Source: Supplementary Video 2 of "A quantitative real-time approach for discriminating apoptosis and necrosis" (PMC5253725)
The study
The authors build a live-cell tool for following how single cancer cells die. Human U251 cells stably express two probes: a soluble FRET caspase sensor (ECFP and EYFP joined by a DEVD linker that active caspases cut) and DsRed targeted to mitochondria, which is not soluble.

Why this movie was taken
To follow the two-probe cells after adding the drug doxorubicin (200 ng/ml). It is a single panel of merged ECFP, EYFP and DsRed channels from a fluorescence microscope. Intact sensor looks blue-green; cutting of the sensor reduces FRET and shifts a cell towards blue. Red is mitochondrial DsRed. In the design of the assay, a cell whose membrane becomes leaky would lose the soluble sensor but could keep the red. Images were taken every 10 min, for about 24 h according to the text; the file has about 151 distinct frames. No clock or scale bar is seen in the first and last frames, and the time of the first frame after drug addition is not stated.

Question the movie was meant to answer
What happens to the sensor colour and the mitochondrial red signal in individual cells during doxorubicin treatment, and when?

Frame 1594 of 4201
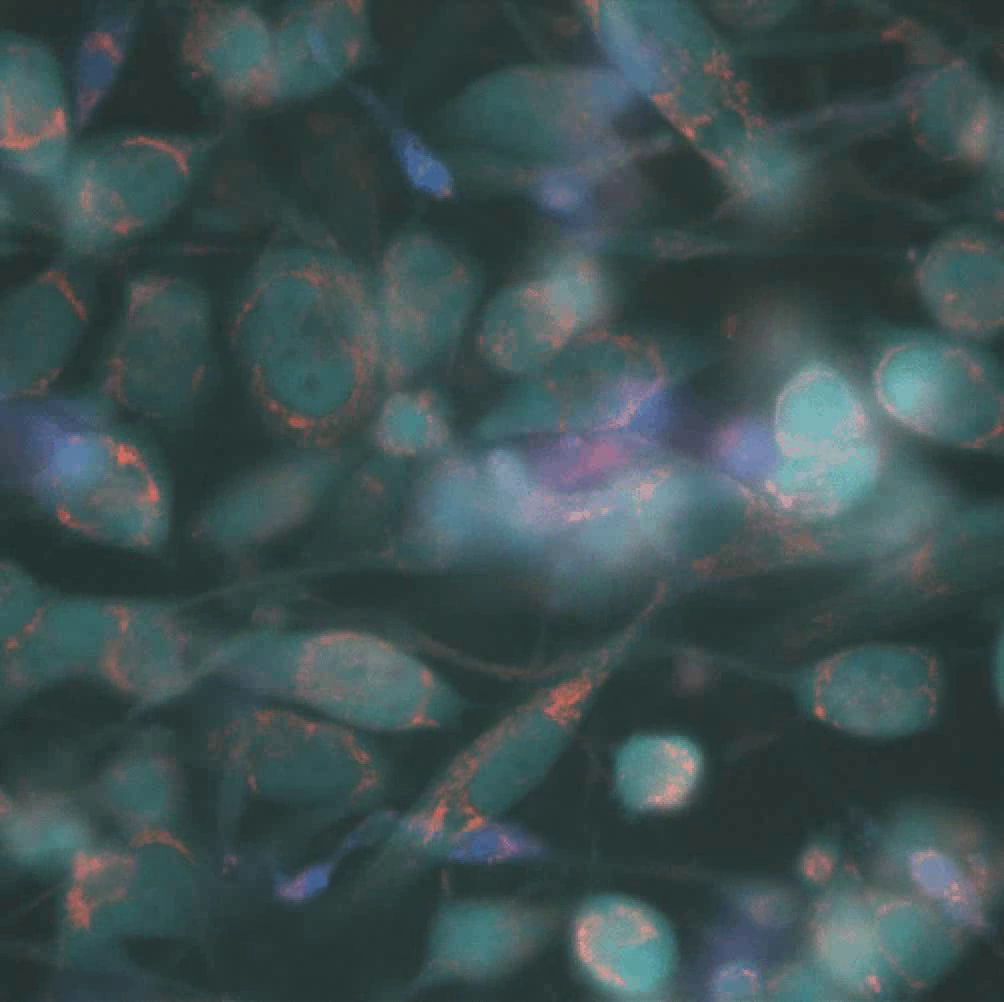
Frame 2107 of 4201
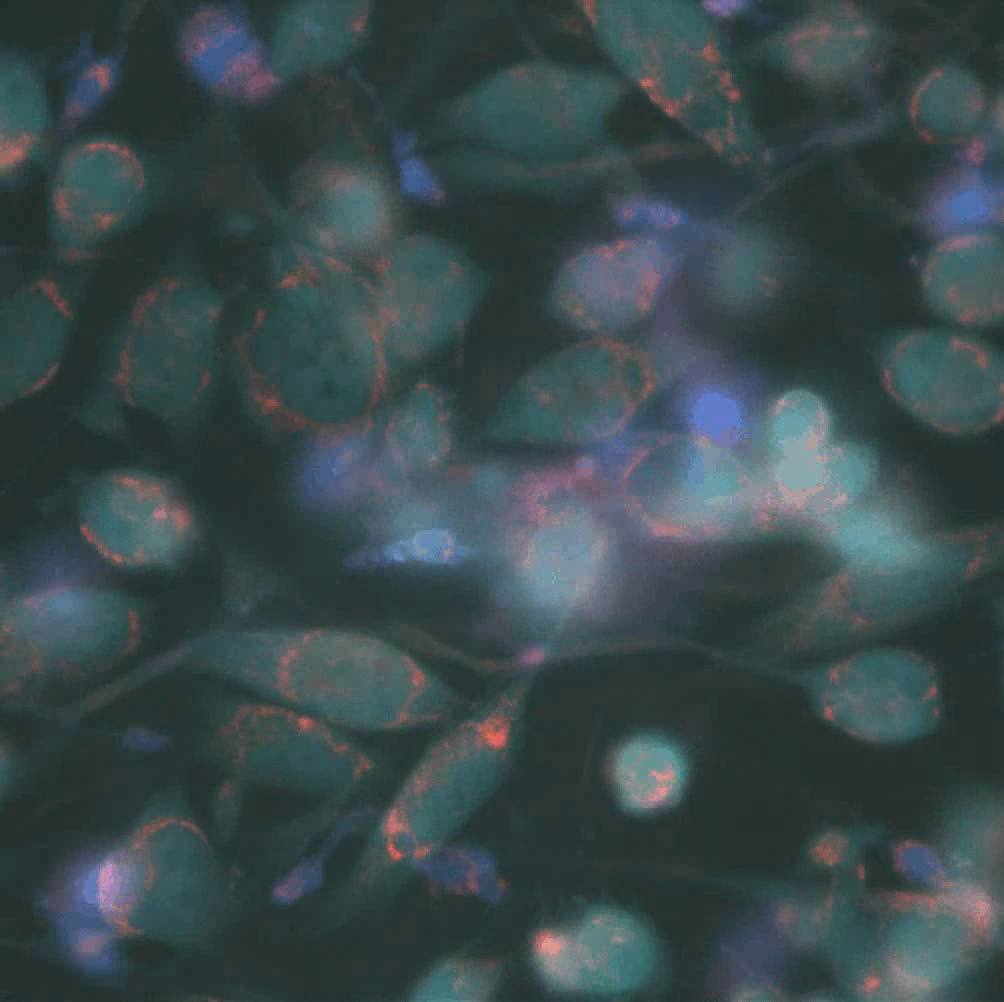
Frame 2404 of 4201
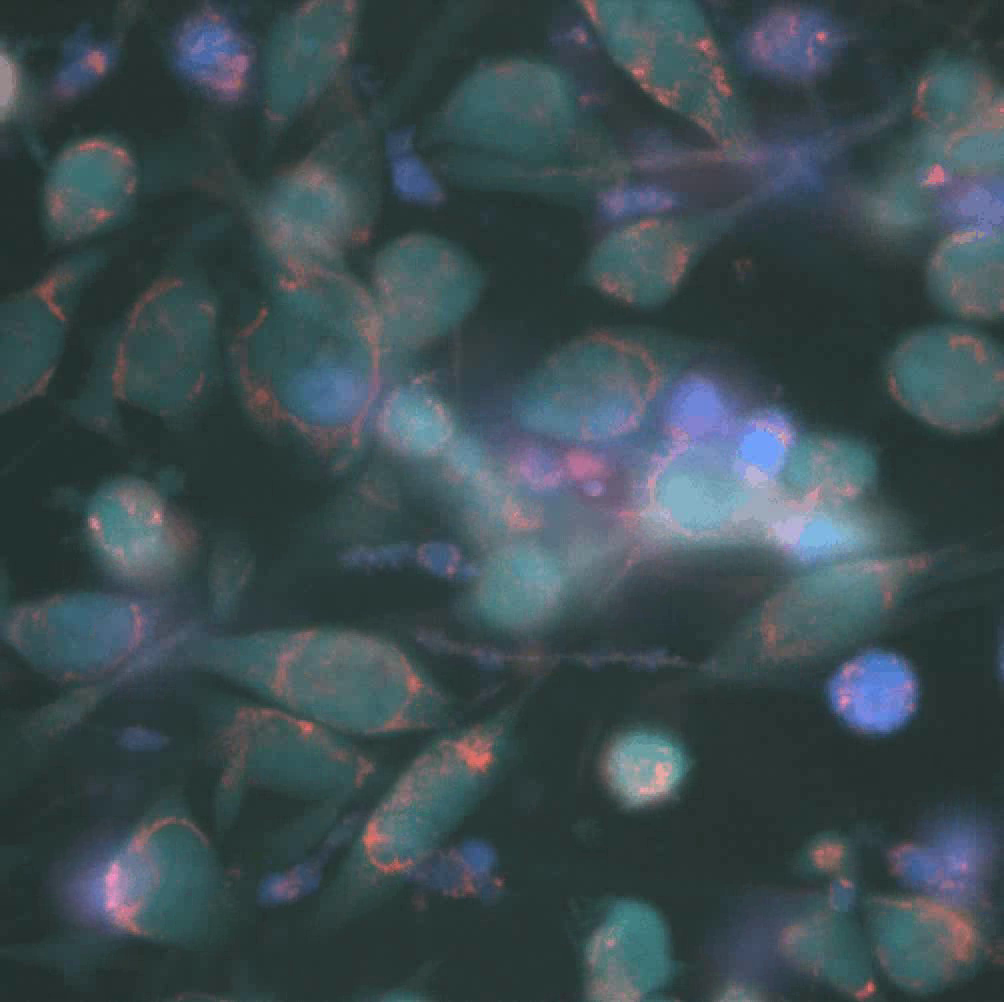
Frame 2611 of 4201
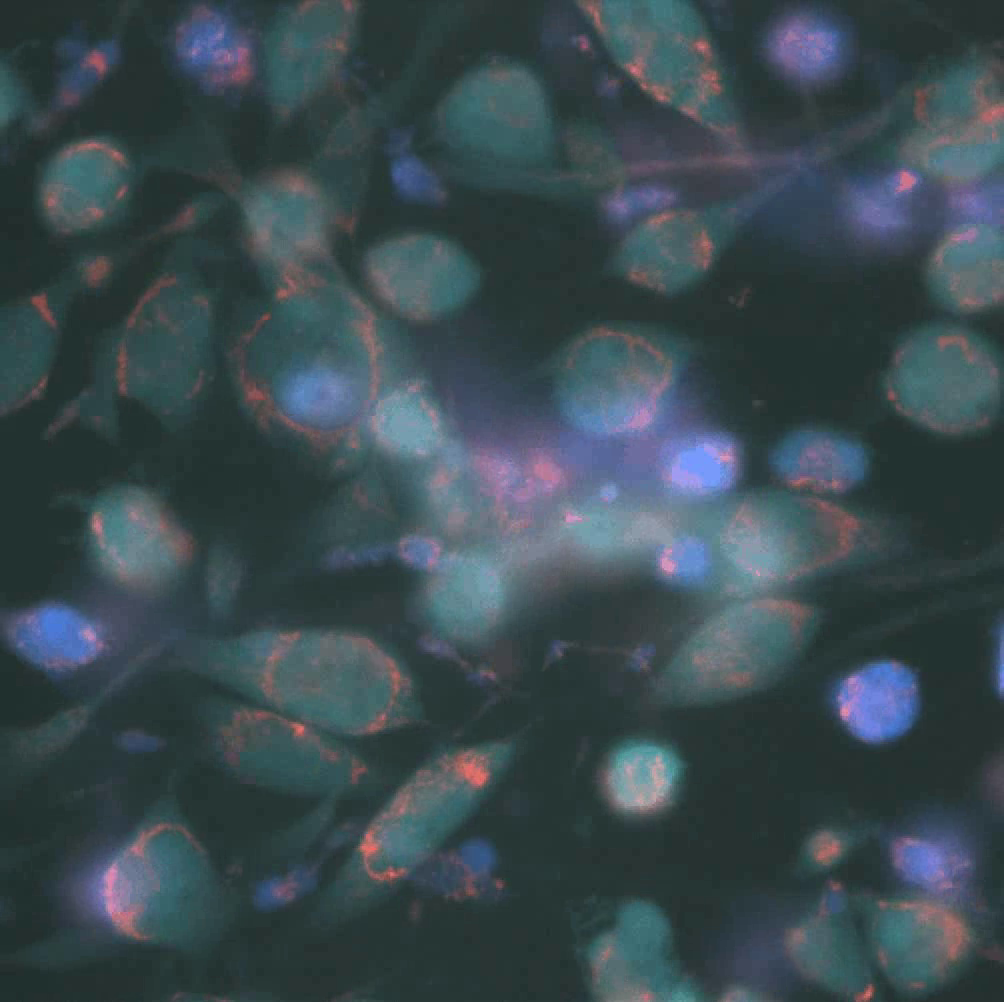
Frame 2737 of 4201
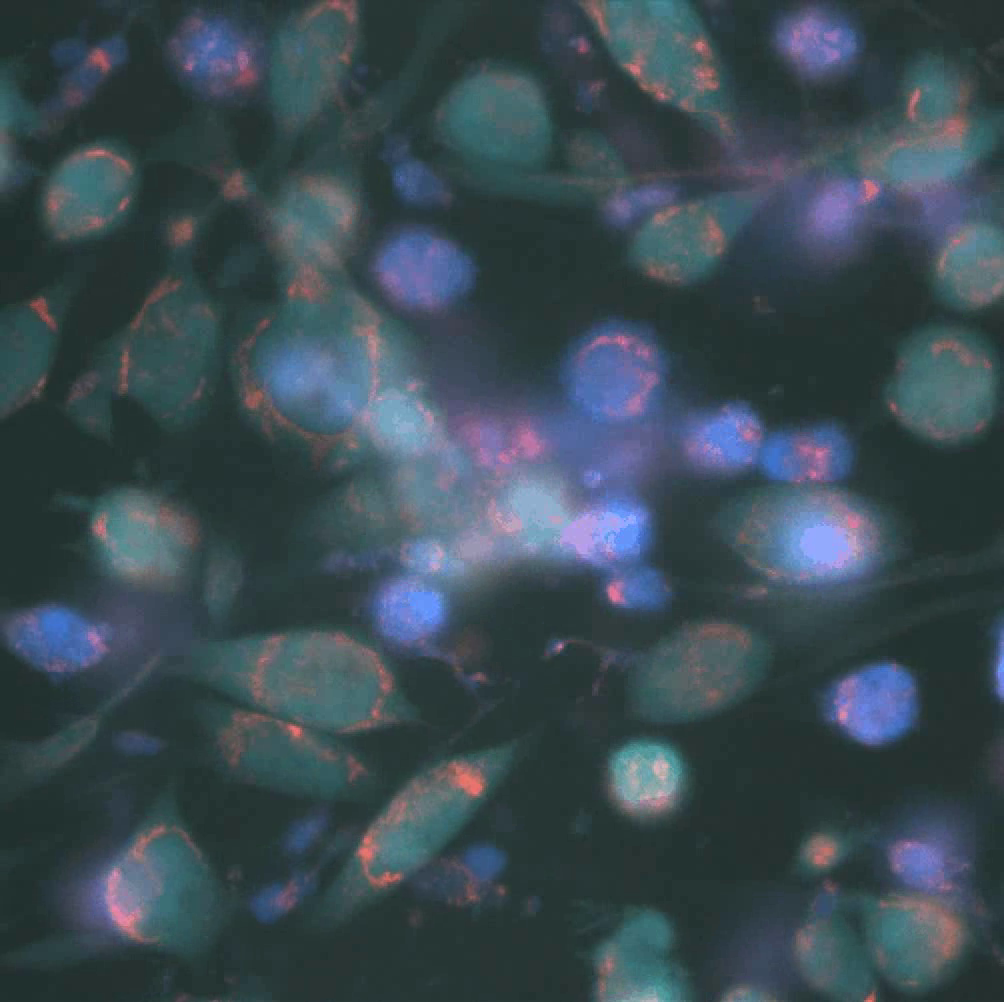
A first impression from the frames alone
Best candidate for sensor lost while red is kept. Seen: a magenta patch present by 1552-1671 becomes a granular red body with little sensor of its own by about 2506-2625. It stays in place to the end, turning from punctate (to about 3103) to smoother and dimmer. Established: the assay reads low sensor plus retained mitochondrial DsRed as a leaky membrane. Inference: this may be an apoptotic cell that became secondarily necrotic while most other dead cells kept sensor, and the later smoothing may be mitochondrial breakdown. Defocus, overlap and doxorubicin fluorescence prevent a firm reading.

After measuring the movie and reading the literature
Blurred red corpse: sensor loss not shown
One blurred, red-rich dead body in a pile of drug-treated cancer cells has unusually little caspase-sensor signal, but its parent cell and the moment of any sensor loss cannot be traced, so the movie does not show that a dying cell became leaky.

The tests that would decide this cannot be run on a merged, compressed movie: separate raw channels, a z-stack and a membrane-integrity dye. The one that could be tried, tracing the parent cell, failed.

The assay treats a cell that lost its soluble sensor but kept mitochondrial DsRed as leaky. The first reader proposed one such cell in the upper part of the central pile.

What is seen. One granular, red-rich body persists from about frame 2313 to the end, drifting left and up. Against the median surround it is 17-40 grey levels redder, while its blue excess falls from +15 to about -2. Blue-selected dead cells (15-24 per frame) have median blue excess of 52-61. The body's red/blue ratio exceeds all of them at 3105, 3601 and 4177 on both backgrounds tried. This favours the first reader. Its red also becomes smoother after about 3900.

What is not shown. A faint blue core is visible at 2401 and 3305-3753, and on the second background the body keeps 8-32 blue levels without a lasting drop. The link to the magenta patch at 1552-1671 fails; two lobes separate only at 2313-2401. Parent, caspase activation and leakage are unseen.

Two checks weaken the colour argument. Red patches inside sensor-positive cells also show red excess without blue excess. And one traceable top-left corpse separates into blue balls and a nearly pure red clump, although its blue also dims, so it does not exclude leakage.

A positive case exists. In the CCCP movie one blue cluster is intact at frame 694, faint at 745 and almost gone by 793-844, leaving red clumps. Two of four valinomycin cells turn blue and then lose sensor. H2O2 cells end red-only. No such step is seen here, but overlap and blur could hide it.

The paper. It says none of the cells in this movie turned necrotic even 8-10 h after caspase activation. The body is visible, unlabelled, in Fig 2b at 24 h. Fig 2c labels red-only necrotic cells at the same doxorubicin dose.

Judgement (inference). Most likely, about 55%, an out-of-focus apoptotic corpse or fragment with weak sensor masked by haze; secondary necrosis about 30%. The cause of smoothing is untested: two of five comparison cells lose some texture, two stay flat, one gains. Even if true, it adds one cell to a class the authors already show.

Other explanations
1. Secondary necrosis before or around 2313, or slow leakage after (about 30%). For: ratio and declining blue above; the same cells do it under CCCP and valinomycin. Against: no parent, no step; in the CCCP case a bright blue cluster is intact at frame 694, faint at 745 and almost gone at 793-844, with red kept. Haze could hide such a step here.
2. Debris or a low-sensor cell present from the start (about 10%). For: haze here from frame 9. Against: continuity with the body is not established.
3. Doxorubicin fluorescence as the main red source (about 5%). Red is granular and ring-like until about 3457, as expected of mitochondria (inference); a diffuse late contribution is untested.
4. For the smoothing only: depth change or mitochondrial breakdown. c42 and c4 lose some texture, c17 and c24 do not, the spindle cell gains; the two causes are not separated.
5. Bleaching: cannot be excluded as a contributor. Tracked dead cells keep sensor to the end but some decline (164 to 127; 133 to 86; 131 to 71).

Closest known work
PMC5253725 (opened; source), nearest: same cells, probes and readout; reports primary and secondary necrosis with red kept, including doxorubicin 'N' cells in Fig 2c. What would be left as new is only one possible exception to its statement about this movie, and that is not shown.
PMC8720079 (opened, passages): apoptosis-driven secondary necrosis measured by dextran influx/efflux in anti-Fas-treated L929 cells; same general process, different cells, stimulus and probe.
PMC3103529 (opened, keyword passages): same kind of FRET caspase imaging; the passages returned did not describe the two-probe necrosis readout.
Not opened (abstract openings only): PMC12697764, PMC6288192, PMC4629133, on secondary necrosis and gasdermin E, and doxorubicin necrosis in kidney cells.

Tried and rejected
Automatic tracking by red fraction: mask area jumped (about 1000 to 4000 px), so hand-placed centres and sector backgrounds were used. Red/blue ratio as proof of sensor loss: the body is an outlier, but the comparison cells were chosen by their blue, and red-selected patches in sensor-positive cells give the same signature. Tracing to a parent: failed before about 2313. Long-term blue tracks of peers: several early points jumped to neighbours, so only isolated stretches are used.

